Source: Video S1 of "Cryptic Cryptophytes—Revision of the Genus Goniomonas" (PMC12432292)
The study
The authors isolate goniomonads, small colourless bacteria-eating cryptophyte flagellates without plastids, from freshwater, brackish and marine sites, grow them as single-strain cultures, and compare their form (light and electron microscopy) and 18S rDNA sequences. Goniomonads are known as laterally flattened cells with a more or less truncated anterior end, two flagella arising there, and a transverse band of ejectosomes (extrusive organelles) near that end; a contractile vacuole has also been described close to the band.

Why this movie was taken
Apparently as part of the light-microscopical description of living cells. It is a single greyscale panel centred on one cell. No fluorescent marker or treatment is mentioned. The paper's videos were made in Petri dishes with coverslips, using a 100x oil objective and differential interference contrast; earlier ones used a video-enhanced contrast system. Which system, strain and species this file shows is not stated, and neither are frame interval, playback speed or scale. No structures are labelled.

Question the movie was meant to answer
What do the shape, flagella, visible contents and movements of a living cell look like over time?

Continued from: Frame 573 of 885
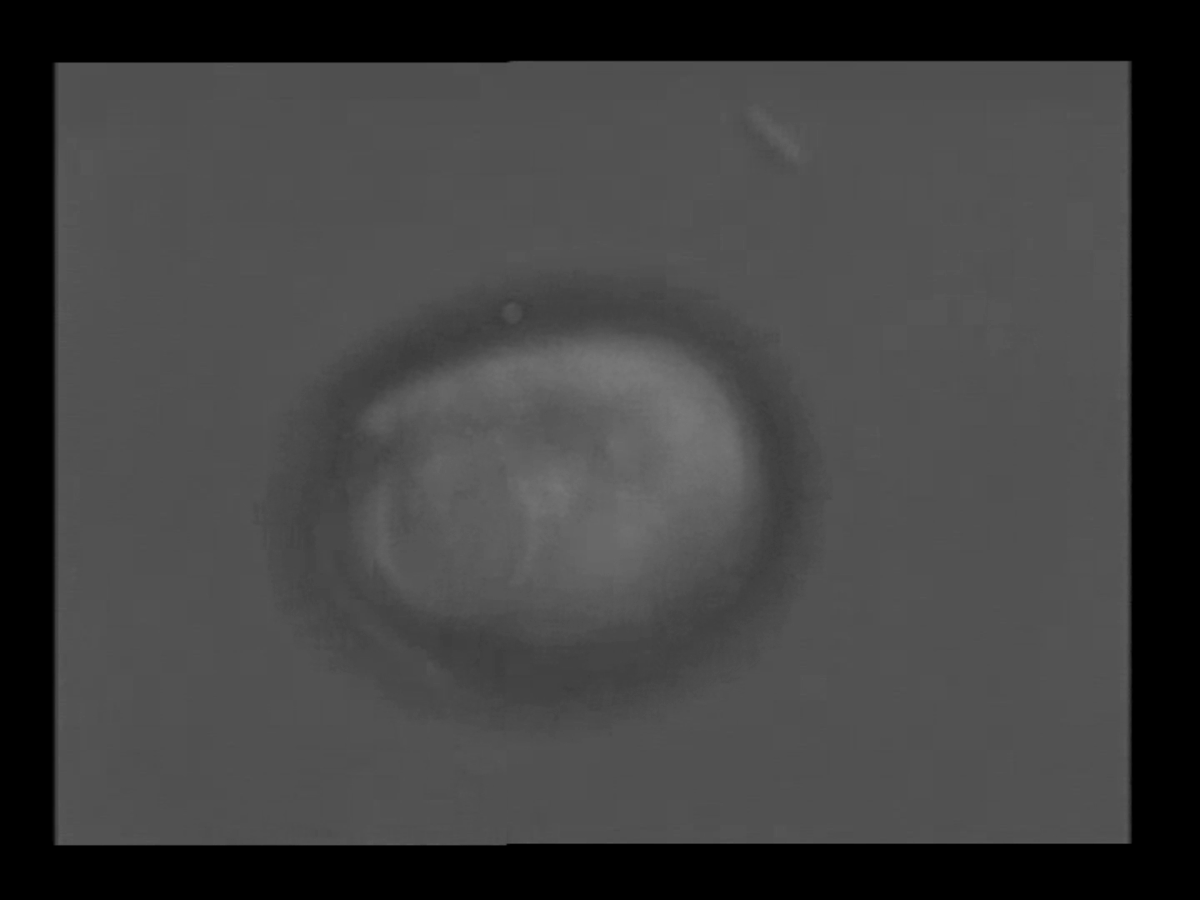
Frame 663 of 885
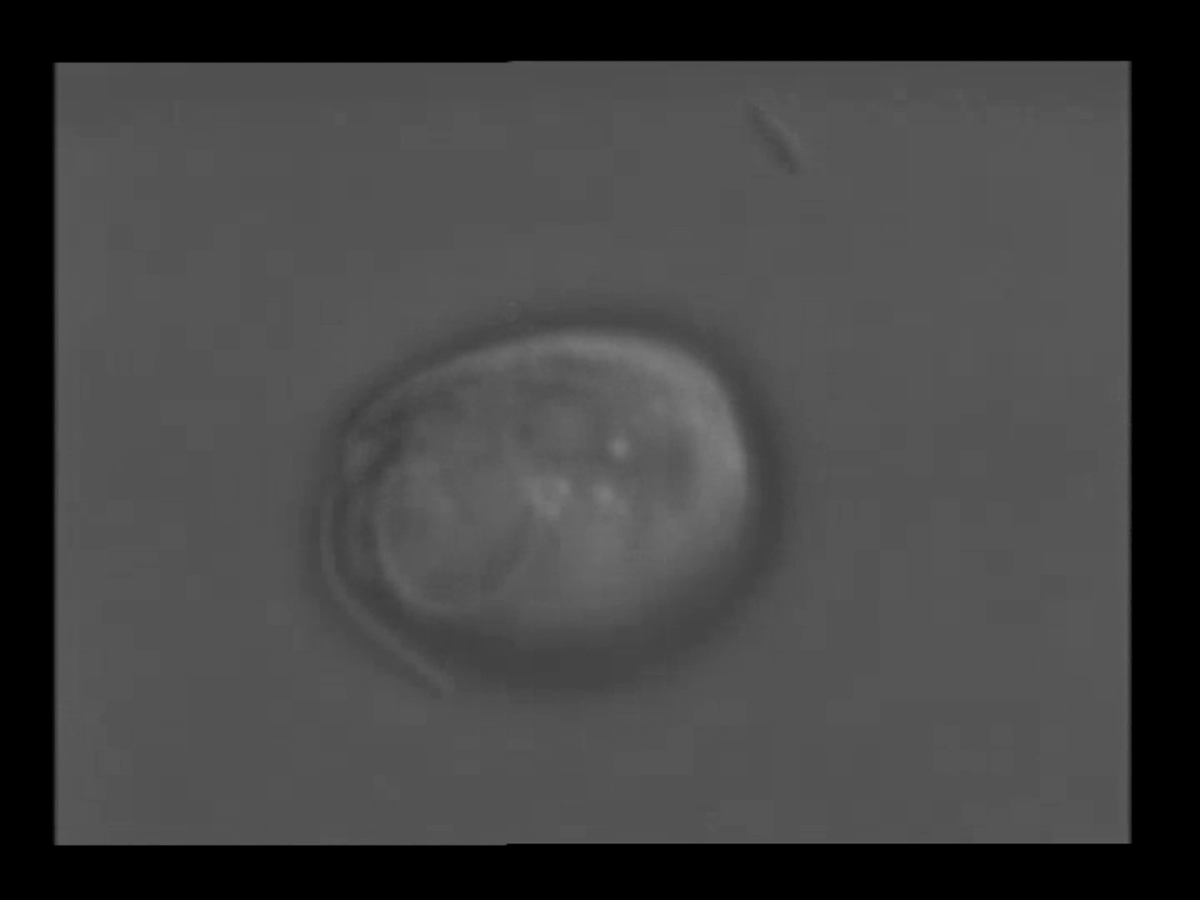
The goniomonad stays at rest as the focus moves slightly farther out of its body and then returns, and its main structures reappear where they were. The flagellum comes back quickly along the same course, with its free end in place and no beat evident, so its loss was optical.

The large compartment's walls also return at about their original separation. Its far wall passes from a pale curve, nearly closing a rounded outline, to a darker, straighter edge beside the mid-cell granules. This reverses the earlier sequence, as focus would, and supports a persistent body, probably a large vacuole, over a contractile vacuole seen pumping. An unseen cycle remains possible.

At the angular corner, the blunt lip separates again into streaks running inward near the start of the flagellum, consistent with an anterior depression, though the attachment and any second flagellum remain unresolved. The small particle beside the cell fades in place as the cell sharpens, so it probably lies at a different depth, on the glass.

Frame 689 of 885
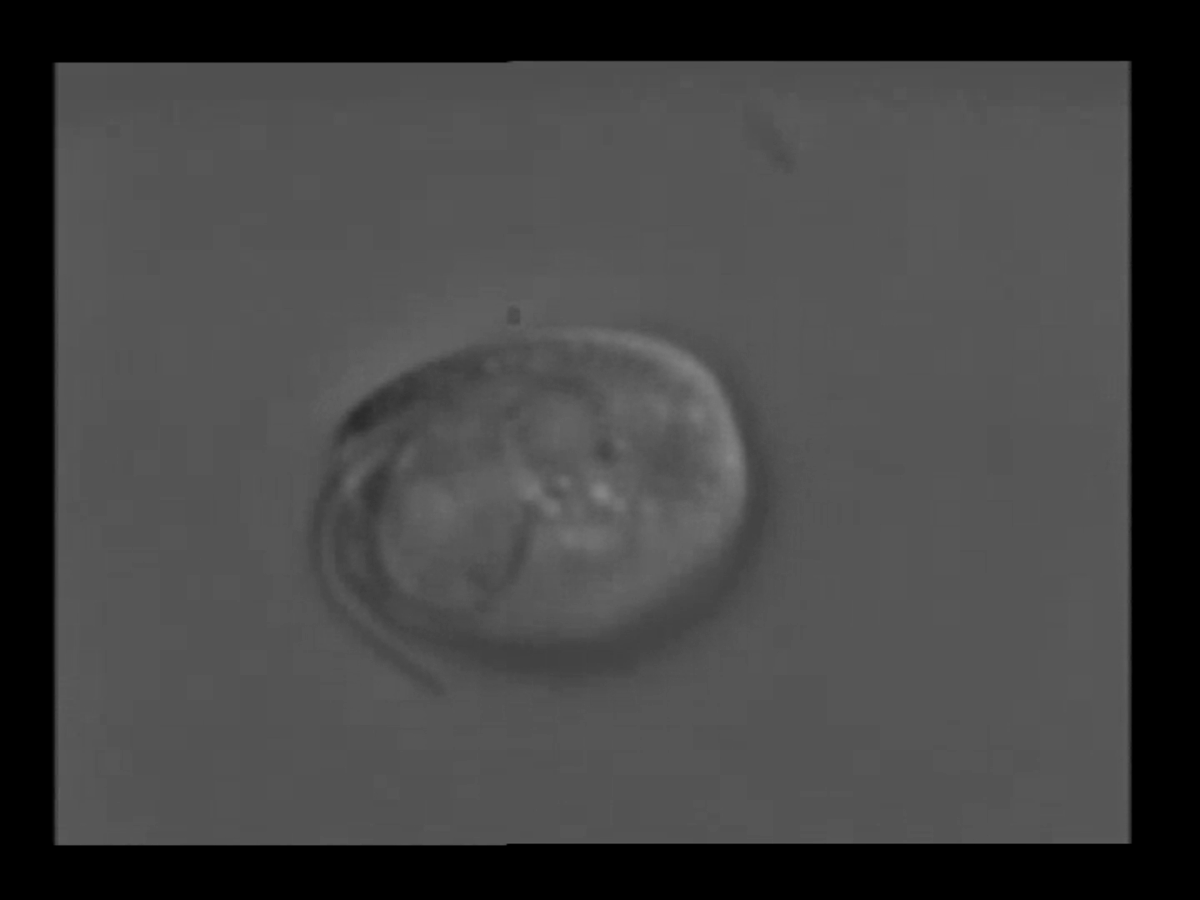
The goniomonad stays at rest as the focus moves deeper into its body, and its contents return layer by layer in their former places. The probable nucleus regains its rounded outline in mid-cell. The granule beside it turns from bright to dark only late in the interval, without moving, so this is no sign of digestion.

The large compartment's far wall darkens steadily but neither wall moves inward, so there is still no pumping. Its near wall lies against the dark curved band behind the anterior margin; the band may therefore be partly the compartment's own edge, and no separate ejectosomes are resolved. The dense patch at the angular corner reappears early and extends along the side margin, a poor match for a transverse ejectosome band.

The flagellum keeps its course without a clear beat. The small particle beside the cell now sharpens with the cell, so my depth argument for placing it on the glass no longer holds; it stays put, uncaptured.

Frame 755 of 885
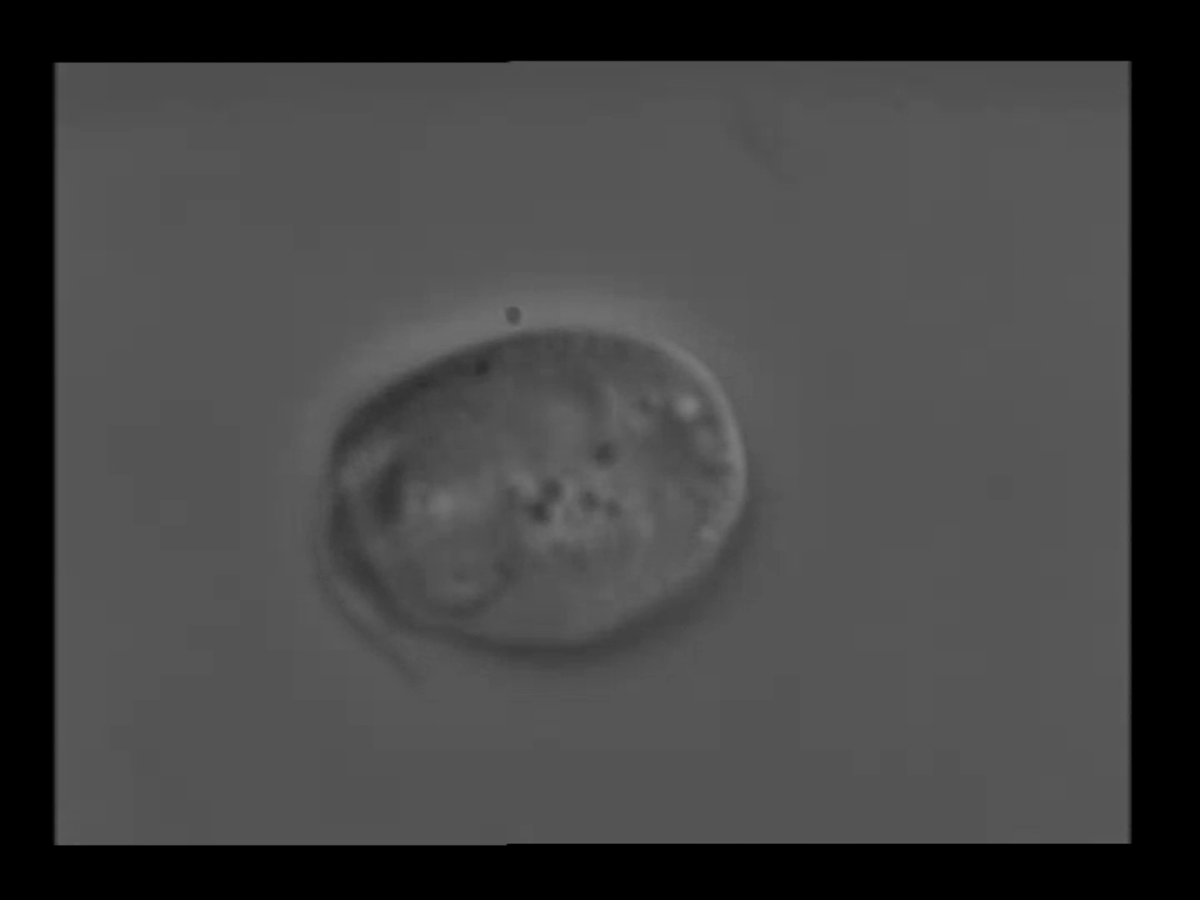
The goniomonad stays at rest while the focus goes deeper into its body, returns, and goes deeper again, and this repeat tests whether the large compartment pumps. Its outline narrows to a small rounded contour near the side margin, regains nearly its full size when the focus returns, and narrows again. Each time the mid-cell granules turn dark, bright and dark in place, in step with it. The same sequence also dims and restores the flagellum, so the apparent shrinkage is optical sectioning and not discharge. A rounded body that tapers with depth, probably a large vacuole, explains this better than a surface fold, but its function stays open.

At the deeper level, a short dense patch remains behind the anterior face, clear of the narrowed compartment. It is therefore probably not just the compartment's edge, as I suggested for the dark band. Its position and direction suit an ejectosome band, though no separate units are resolved. The small particle beside the cell stays put, uncaptured.

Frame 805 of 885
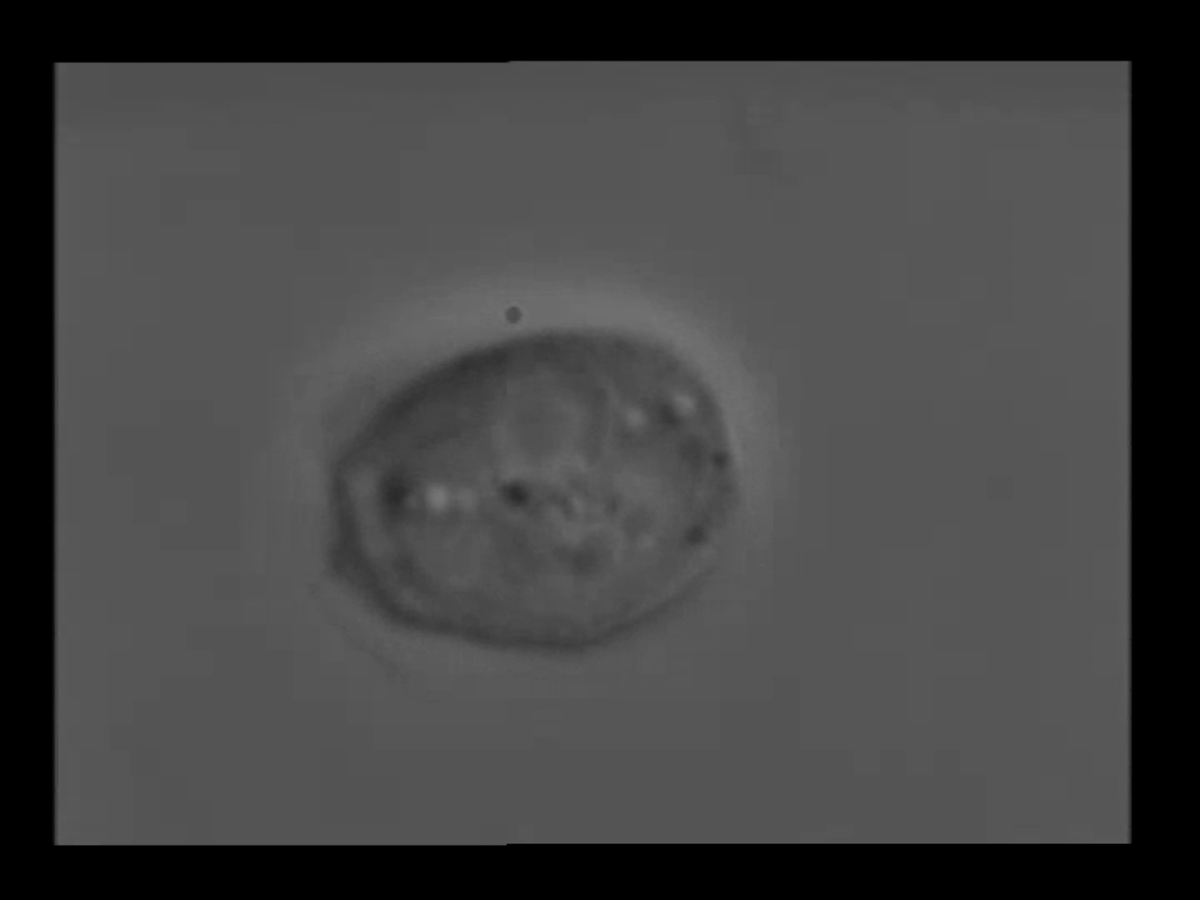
The goniomonad stays at rest while the focus moves deeper into its body, and this layer shows slow rearrangement of its rear contents since earlier passes. The front of the granule row and the probable nucleus lie almost where they did, but the two rear granules now stand nearly half again as far apart, and the outer one lies clearly nearer the side margin beside the nucleus. Refocusing an unchanged cell would not produce this, so these bodies have probably been carried slowly through the cytoplasm.

The large compartment's remaining contour and the flagellum fade together. Neither draws inward, so this again argues against discharge or withdrawal. The nucleus regains its pale rounded outline, and dark granules sharpen along the rear margin, consistent with a repeatable layer of cortical bodies.

The short dense patch behind the anterior face contracts to a compact spot in line with bright granules leading toward mid-cell. This weakens my recent ejectosome-band reading: it may simply be the front of the lengthwise granule row.

A pale inner contour separates from the anterior margin, and a small dark bulge stands out beyond it on the flagellar side. This could be a lip of the anterior depression or the blurred flagellum pressed against the cell; no attachment is resolved. The small particle beside the cell stays put, uncaptured.

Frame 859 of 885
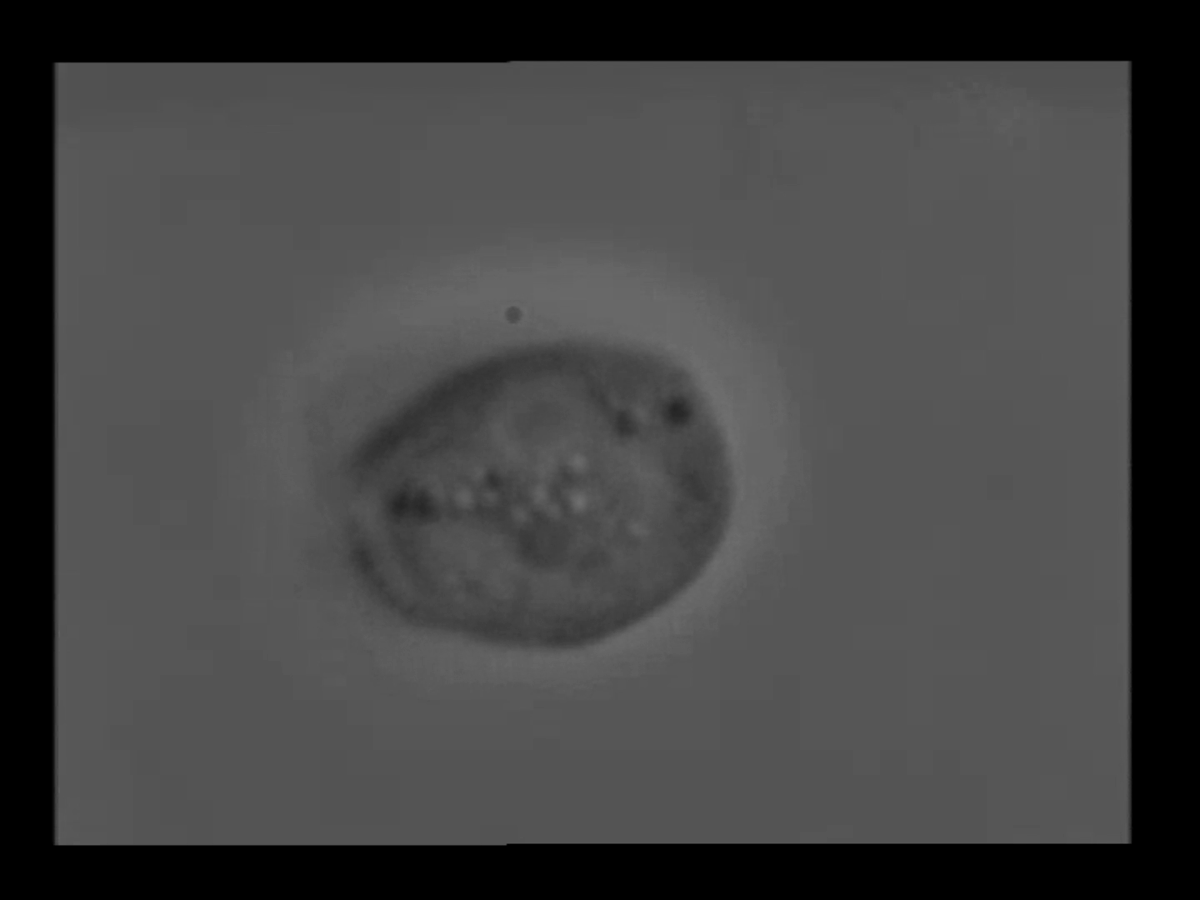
The goniomonad stays at rest while the focus continues deeper, and the slow rearrangement of its rear granules shows again now that both are dark. Compared with the first pass through this level, the outer granule has moved toward the side margin by about 8% of the cell's length and the pair has spread and turned, while the front of the granule row has hardly shifted. The two turn from bright to dark well apart in time, the outer one first, whereas on the first pass they switched almost together, so their depths have probably separated too. Slow cytoplasmic flow or transport would explain this; neither granule is released.

The rear cortical granules blur away, and the larger rounded body in mid-cell darkens near its old place, still consistent with a food vacuole or storage body.

The dense anterior patch gradually resolves into two neighbouring dark bodies, in line with the bright granules behind. This again favours the front of the granule row over an ejectosome band.

As the dark bulge fades, the pale gap between two lips returns for a third time. Its repeated appearance at a similar level supports an anterior depression open through part of the cell's thickness, though no flagellum is seen emerging. The probable nucleus softens in place.

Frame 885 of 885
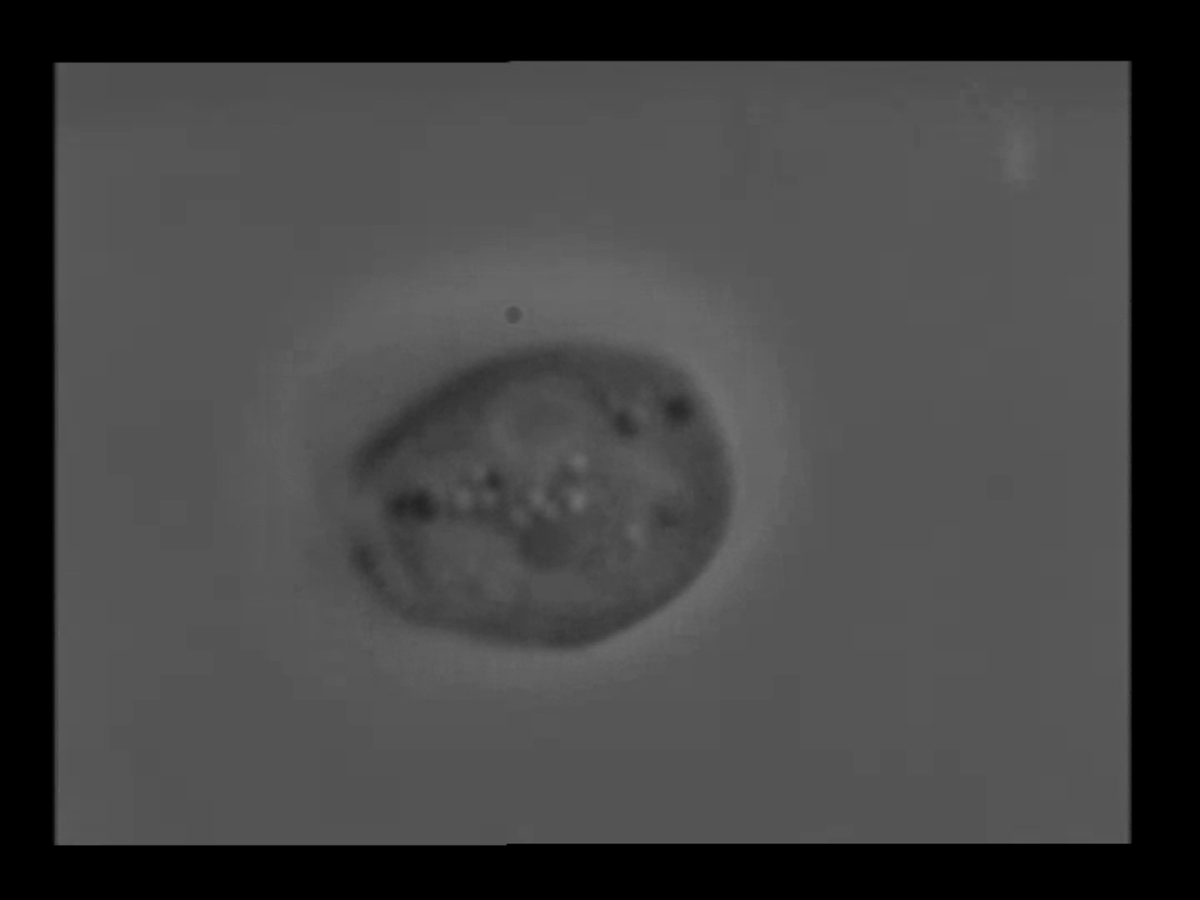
The goniomonad ends the recording at rest, with one small change near its rear margin that may be further internal movement. A diffuse dark patch against that margin gives way to a small, darker spot slightly farther in, most clearly in the last frames, with a pale area beside it. The paired rear granules and the granule row barely alter within this interval, so refocusing is less convincing here than before. A vesicle or granule shifting in the cortical cytoplasm would fit the slow rearrangement already seen in this region, but so would a body just coming into focus; one brief change cannot decide, and nothing is released.

The rear pair keeps its widened spacing. The probable nucleus keeps its faint ring, the mid-cell rounded body stays dark in place, and the gap between the anterior lips remains open, still without a visible emerging flagellum. A blurred body far from the cell condenses into a streak, perhaps a drifting bacterium, with no response. No flagellar beat, feeding or vacuole cycle has been demonstrated, and the ejectosome band remains unidentified.

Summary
Goniomonads are known to eat bacteria, using two anterior flagella to move and handle prey. This cell stays at rest throughout, and most of the change comes from refocusing through its thickness. Its layers recur in order. Near one face lie a motionless flagellum folded back along the margin and a large rounded compartment, probably a vacuole (frames 1–97, 475–755). Deeper are a probable nucleus and granules (about frames 179, 405, 689, 805). Deeper still, a pale gap opens between two anterior lips, with a lengthwise granule row and paired rear granules (frames 205, 321, 859–885). Around frame 257 the focus nears the opposite face, where the outline narrows and granules blur together. Flagellum and compartment return in place after each loss, so neither withdrawal nor emptying was shown. The cell's interior is not static: at matched focus, the outer rear granule moves toward the side margin by about 8% of the cell's length between frames 205 and 885, while the outline and the front of the granule row hardly shift. Neighbouring bodies, probably swimming cells, and bacteria pass without visible response or capture.

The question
The movie answers partly. It shows shape and contents fairly well: a smooth oval cell that tapers with depth. At mid-depth its anterior edge looks flattened between an angular corner and a small bulge (about frames 179, 405, 783–805), compatible with the truncated anterior expected of the group, though the bulge may be the blurred flagellum. One flagellum is clear (frames 1, 497, 663); a second is unresolved, as are the attachments. Granules, a probable nucleus and a large compartment are visible (frames 1, 475, 663, 885), but their identities are inferred. No ejectosome band could be identified. Movement is limited to slow granule rearrangement: no swimming, feeding or vacuole cycle appears, and the visible flagellum's sharp shaft argues against even a fast beat. Unknown frame timing and changing focus leave slow pumping open.

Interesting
First, the flagellum lies still while other bodies, probably swimming cells, pass; in another recording of the study a goniomonad that stays in place visibly moves its flagella. This could be an attached resting state, or a cell held by the coverslip, stressed or dead. I am confident of the stillness, not its cause. Timed recordings in deeper chambers, with added bacteria and a viability dye, would separate these.

Second, the large compartment keeps its far wall in the same place on every pass at similar focus. In another recording of the study, a vacuole similarly placed behind the anterior end shrinks away while nearby contents stay in focus, so a contractile vacuole here is plausible but not shown; a food or storage vacuole also fits. Fixed-focus timelapse under changed salinity would test pumping, and fluorescent bacteria or an acid-sensitive dye would test digestion.

Third, rear granules spread apart and turn relative to each other while the granule row running inward from the anterior gap keeps its front end in place (frames 205, 321, 885). Slow cytoplasmic flow, active transport or passive drift could move them, and the row might mark the route of ingested food; both are guesses. Fixed-focus tracking with cytoskeletal inhibitors, pulse-feeding of labelled bacteria and serial-section electron microscopy would test them and could locate the ejectosomes.

